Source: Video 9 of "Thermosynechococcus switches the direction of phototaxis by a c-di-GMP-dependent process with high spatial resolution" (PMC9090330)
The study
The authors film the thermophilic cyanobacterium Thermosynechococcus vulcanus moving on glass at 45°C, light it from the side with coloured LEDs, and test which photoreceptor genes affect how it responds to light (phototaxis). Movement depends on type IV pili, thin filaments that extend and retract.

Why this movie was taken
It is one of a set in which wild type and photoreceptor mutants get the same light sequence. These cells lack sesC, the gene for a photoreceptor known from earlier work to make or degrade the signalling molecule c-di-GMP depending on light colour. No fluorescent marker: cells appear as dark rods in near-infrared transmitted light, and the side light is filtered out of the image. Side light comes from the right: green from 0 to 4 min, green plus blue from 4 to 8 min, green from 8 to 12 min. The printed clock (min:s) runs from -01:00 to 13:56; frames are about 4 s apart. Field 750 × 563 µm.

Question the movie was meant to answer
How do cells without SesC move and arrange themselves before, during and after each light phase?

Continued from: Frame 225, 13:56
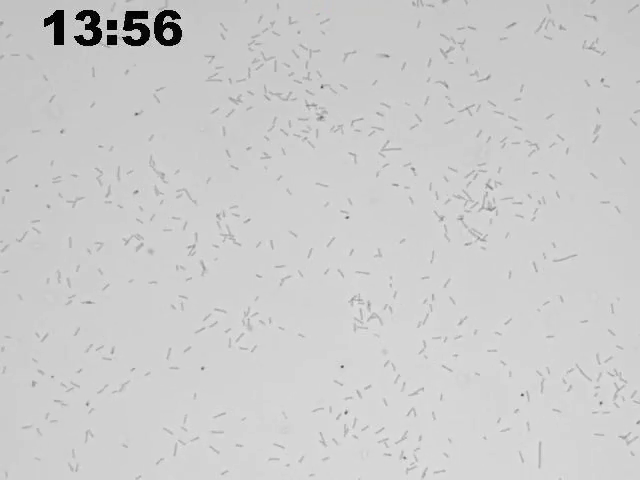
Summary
*Thermosynechococcus* cells crawl by extending, attaching and retracting type IV pili; pili probably also grip neighbours, so adhesion and travel can run together. Before side light (-01:00 to 00:00), ΔsesC rods moved at about 0.9 µm/s with no net direction. Under green they formed bundles and stars, and from about 00:25-00:40 groups moved away from the lamp at 0.7-0.8 µm/s; this weakened after 02:00 as groups loosened. Blue interrupted the bias for about 15 s, then from about 04:20 groups moved away at 0.7-1 µm/s, single rods followed more slowly, and collisions merged groups into compact clumps. After blue went off, groups kept moving away and stayed packed until about 09:20; then release outpaced packing, and by 12:04 mostly single rods, still biased, covered the field. When green ended, cells nearly stopped within 25 s and later resumed slow, undirected movement. Fixed rods and unequal group motion argue against drift. Falling c-di-GMP could explain the dispersal, but it was not measured.

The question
ΔsesC cells have no common direction before light, then move away from the lamp under green (from about 00:30), green plus blue (04:20 to 07:56) and green again (08:00 to 12:00). Blue strengthens this movement but neither adding nor removing it causes a lasting reversal. Single rods share the bias more weakly, and lose it late in the first green phase. Arrangement changes more: groups loosen late in green, become compact under blue and for about 80 s after it, and are largely dispersed by 12:04. Darkness (12:04 to 13:56) removes direction and, at first, most movement. In the companion wild-type movie, cells approach the lamp under green, turn away about a minute after blue is added and approach again about a minute after it ends. Comparison therefore links loss of SesC to movement away under green; one movie per strain is not replication.

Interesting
1. Dispersal lags blue removal by more than a minute. Cells may need time to lower c-di-GMP. In other work SesB degrades it under teal-green light, and another enzyme, Tlr1612, represses aggregation (PMC5871770). In the companion ΔsesB movie groups stay packed throughout the second green phase, which supports SesB over simple ageing, as does the loosening late in ΔsesC's first green phase. Vary blue duration, use a c-di-GMP reporter, and compare ΔsesC with ΔsesCΔsesB.

2. Groups carry a stronger bias than single rods (about 0.5-1 against 0.1-0.3 µm/s on average in most light phases). Contact might average noisy pilus pulling or share directional information; alternatively, rods that are stuck or quickly captured dilute the single-cell average. The difference is clear, its cause uncertain. Track singles and groups at several densities with faster imaging.

3. Movement nearly stops soon after green ends, and upright cells lie down at the same time, then both partly return. Standing on a pole probably needs active pili, and pili may depend on light for energy or signalling. Wild type, ΔsesA and ΔsesB show a similar lull, so it does not depend on SesC. Repeat light-dark cycles with pilus labelling and a pilus-retraction mutant.

